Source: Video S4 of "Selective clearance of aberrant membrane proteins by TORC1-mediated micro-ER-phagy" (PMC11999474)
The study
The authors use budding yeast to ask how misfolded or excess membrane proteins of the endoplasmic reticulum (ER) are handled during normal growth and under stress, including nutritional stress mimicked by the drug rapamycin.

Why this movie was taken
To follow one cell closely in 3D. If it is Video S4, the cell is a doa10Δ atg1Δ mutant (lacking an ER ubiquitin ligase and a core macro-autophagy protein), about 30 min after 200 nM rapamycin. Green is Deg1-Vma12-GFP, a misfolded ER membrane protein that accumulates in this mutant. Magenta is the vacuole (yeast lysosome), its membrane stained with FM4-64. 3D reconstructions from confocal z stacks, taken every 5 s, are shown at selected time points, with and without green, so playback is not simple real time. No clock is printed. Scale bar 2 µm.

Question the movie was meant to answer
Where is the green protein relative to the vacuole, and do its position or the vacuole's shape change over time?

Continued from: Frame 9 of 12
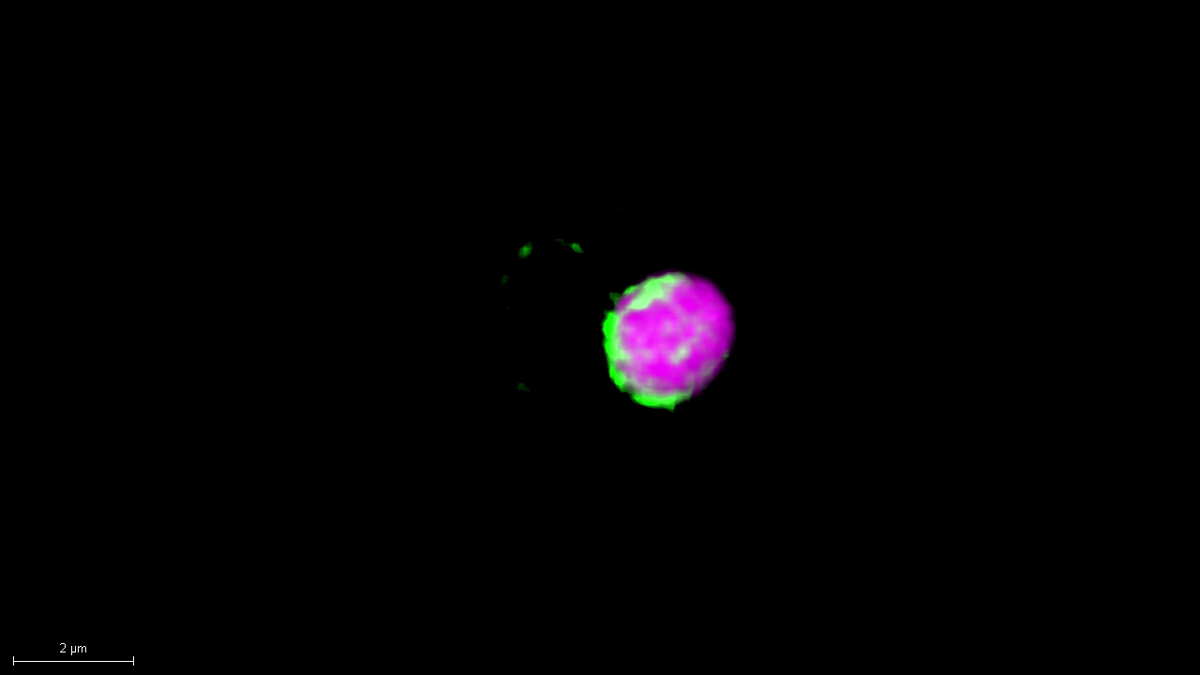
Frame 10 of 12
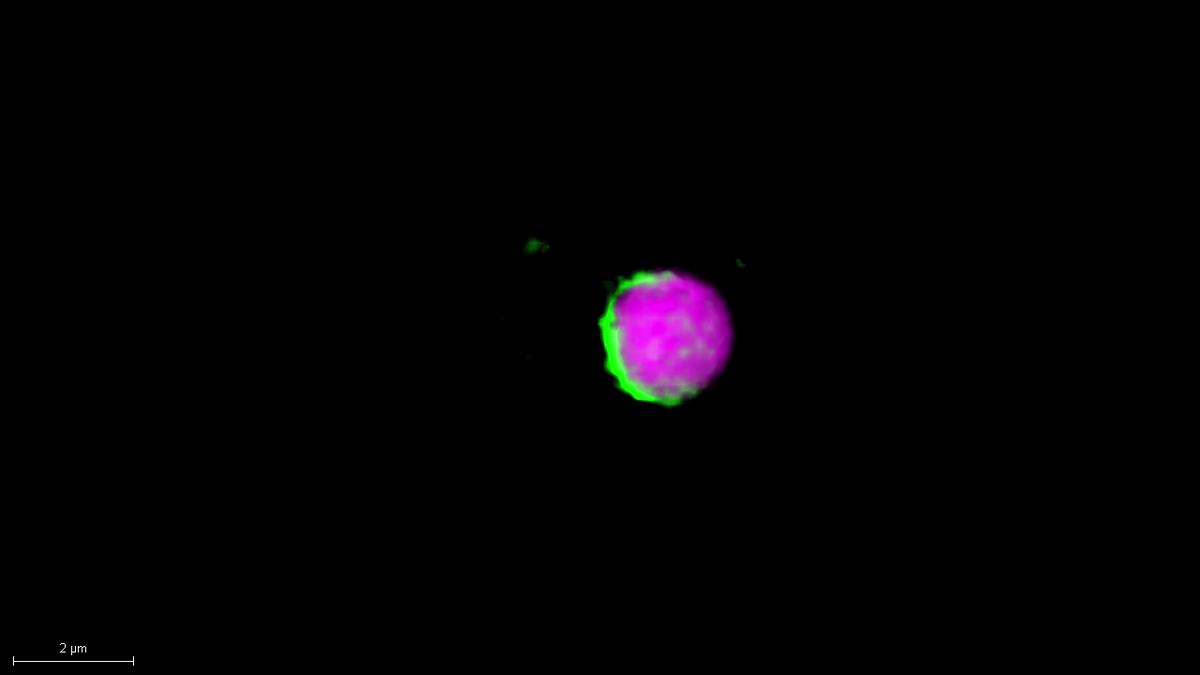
Deg1-Vma12-GFP now forms a nearly continuous shell around the nucleus-facing side of the vacuole, which would fit ER closely apposed to its membrane. The earlier ragged pieces have joined into a smoother crescent about 3.5 µm long. Its curvature follows the vacuole, not the nucleus, so it is unlikely to be just the original envelope. The whole signal, crescent plus mottling, again has the vacuole's diameter and lies about 0.2 µm toward the nucleus, as at the previous time point. That repeated offset raises the chance that the crescent is the overhanging edge of a weak whole-vacuole signal displaced between channels; substrate in the vacuole's own membrane could contribute to it.

The broad patch over the upper vacuole has receded to a narrow rim, favouring ER lying over the near face over cargo carried deeper. The small spot near the vacuole's middle is weaker but still in nearly the same place, amid mottling that cannot distinguish surface, internal and background signal. The vacuole is round, with no resolved pocket, so this view does not show uptake.

Only a few dim fragments of other ER remain. Redistribution toward the vacuole could contribute, but bleaching that leaves such a background behind prevents a firm conclusion.

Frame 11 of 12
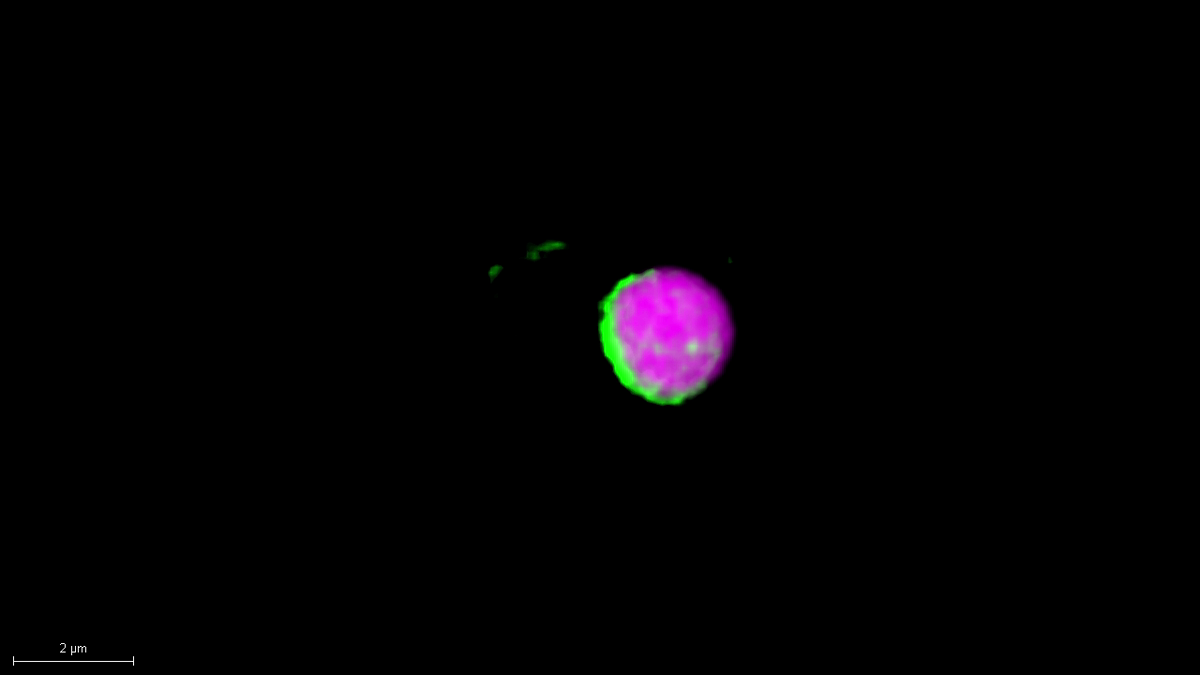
Deg1-Vma12-GFP signal holds its place along the nucleus-facing side of the vacuole, so the crescent is more than a passing feature. It has smoothed and fits the rim more tightly, having lost its small outward projections, while its faint upper end has drawn back slightly. ER flattening against the vacuole through membrane tethers would look like this. So would a whole-vacuole signal displaced between channels, and the evidence for that is now stronger: the signal fills a disc almost exactly the vacuole's size and keeps the same offset of about 0.2 µm for a third time point. Stability therefore does not by itself establish a tethered contact.

A compact spot of about 0.2 µm stands out over the vacuole, beyond its middle from the crescent. A weaker spot lay within 0.2 µm of it last time, so this may be the same object. It could be a small internalised piece of ER membrane, but ER on the near face or a bright grain of the mottling remains possible, and no path from the crescent is visible. The vacuole stays round without a pocket, so microautophagy is not shown.

Dim peripheral ER pieces have reappeared, so some substrate remains outside the crescent and its earlier loss was partly a display effect.

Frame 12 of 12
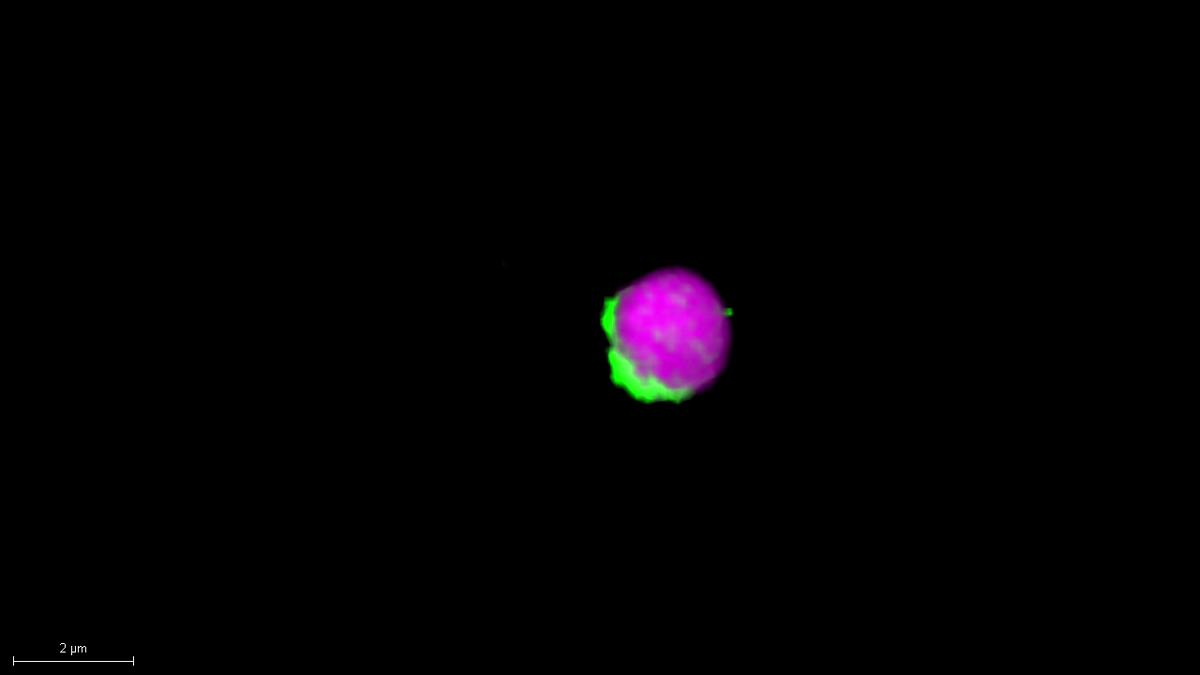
The GFP signal against the vacuole loses its even fit and gathers into two masses: a short piece on the nucleus-facing side and a thicker one, about 1.6 µm long, around the lower rim, joined by a dim film. Deg1-Vma12-GFP has faded from the upper arc, where the vacuole edge is now slightly angular. These uneven masses are more easily explained by ER lying on the vacuole than by a uniform displaced vacuole signal or substrate spread through its membrane. But the mottled disc of vacuole size, still offset by about 0.2 µm toward the nucleus, remains, so both may be present.

The compact spot over the vacuole is gone, which weakens the case for a stable internalised piece, though it could have moved out of view. A new small spot touches the far rim, possibly a peripheral ER fragment that lay just outside it before. Other ER is barely displayed.

Overall, displayed Deg1-Vma12-GFP shifts from the nuclear envelope and cortical ER to the vacuole. Local contact with a deforming vacuole edge is the clearest event; the late wrapping is ambiguous, and uptake is compatible with these views but never resolved.

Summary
Deg1-Vma12-GFP marks the ER of a yeast cell which, if this is the doa10Δ atg1Δ strain, lacks both a major degradation route for the protein and macroautophagy. Rapamycin mimics starvation; in other yeast work it also induces microautophagy, in which the vacuole membrane takes up cargo directly (PMC7542719). No clock is printed, but a companion view of this cell labels frames 6–8 as 3.7 s apart, so the series probably spans about 40 s. In frames 1–3 the protein outlined the nuclear envelope and peripheral ER, beside a vacuole that flexed slightly. In frames 4–6 a wedge and then a band of GFP lay against the vacuole's nucleus-facing edge, which flattened there. In frames 7–8 a tongue, then a compact oval, overlapped the vacuole. In frames 9–11 a crescent wrapped about half its rim, and by frame 12 this had gathered into two masses. Displayed signal away from the vacuole meanwhile fell by about 99%, too fast and too general to be read as degradation or ER transfer. The companion view still shows a faint, nearly complete envelope at frame 7, so bleaching and display threshold explain much of the loss.

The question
The movie answers partly. Displayed Deg1-Vma12-GFP lies mainly outside the vacuole in frames 1–3, touches its edge in frames 4–6, overlaps it most clearly in frames 7–8, and covers its nucleus-facing side in frames 9–12. The vacuole changes shape modestly: tapered, then elongated, then flattened at the contact from frame 4, with the flat facet shifting to beside the arrowed site in frames 7–8, and nearly round afterwards. Local contact in frames 4–8 is well supported. The late crescent is less secure, because all the signal there forms a disc of the vacuole's own size, offset by about 0.2 µm, as dye bleed-through or background with a channel offset would give. Uptake is not shown. A tilted view of frames 7–8 puts the overlapping piece at intermediate depth, not clearly inside, and no pocket, neck or scission is resolved.

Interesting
1. The nuclear envelope keeps a thickened arc facing away from the contact (frames 1–4). Misfolded protein or extra membrane may collect in a domain there. Confidence is moderate that the arc is real, low for its cause. Imaging a neutral ER membrane marker alongside, with FRAP, would separate the two.

2. The late crescent and the mottling over the vacuole keep one offset toward the nucleus (frames 9–12). A channel offset acting on a weak whole-vacuole signal is at least as likely as one-sided ER tethering, although the uneven masses of frame 12 favour some real ER. Confidence in either is low. Cells without GFP or without dye, and two-colour beads, would test the artefact; Nvj1 or Vac8 deletion would test tethering.

3. GFP over the vacuole appears and disappears (frames 5, 7–8 and 9–11), and in frames 7–8 it lies beside a flattened stretch of vacuole edge marked by the authors' arrow. This could be ER probing the surface, or short-lived captured pieces. Piecemeal nuclear microautophagy is reported to need the Atg1 complex (PMC13084708), whereas uptake of stress-induced ER whorls does not need the core autophagy machinery (PMC4163648), so in an atg1Δ cell the second kind is the better model. Confidence is low. Optical sections, correlative electron microscopy, and ESCRT or vacuolar protease mutants could distinguish them.

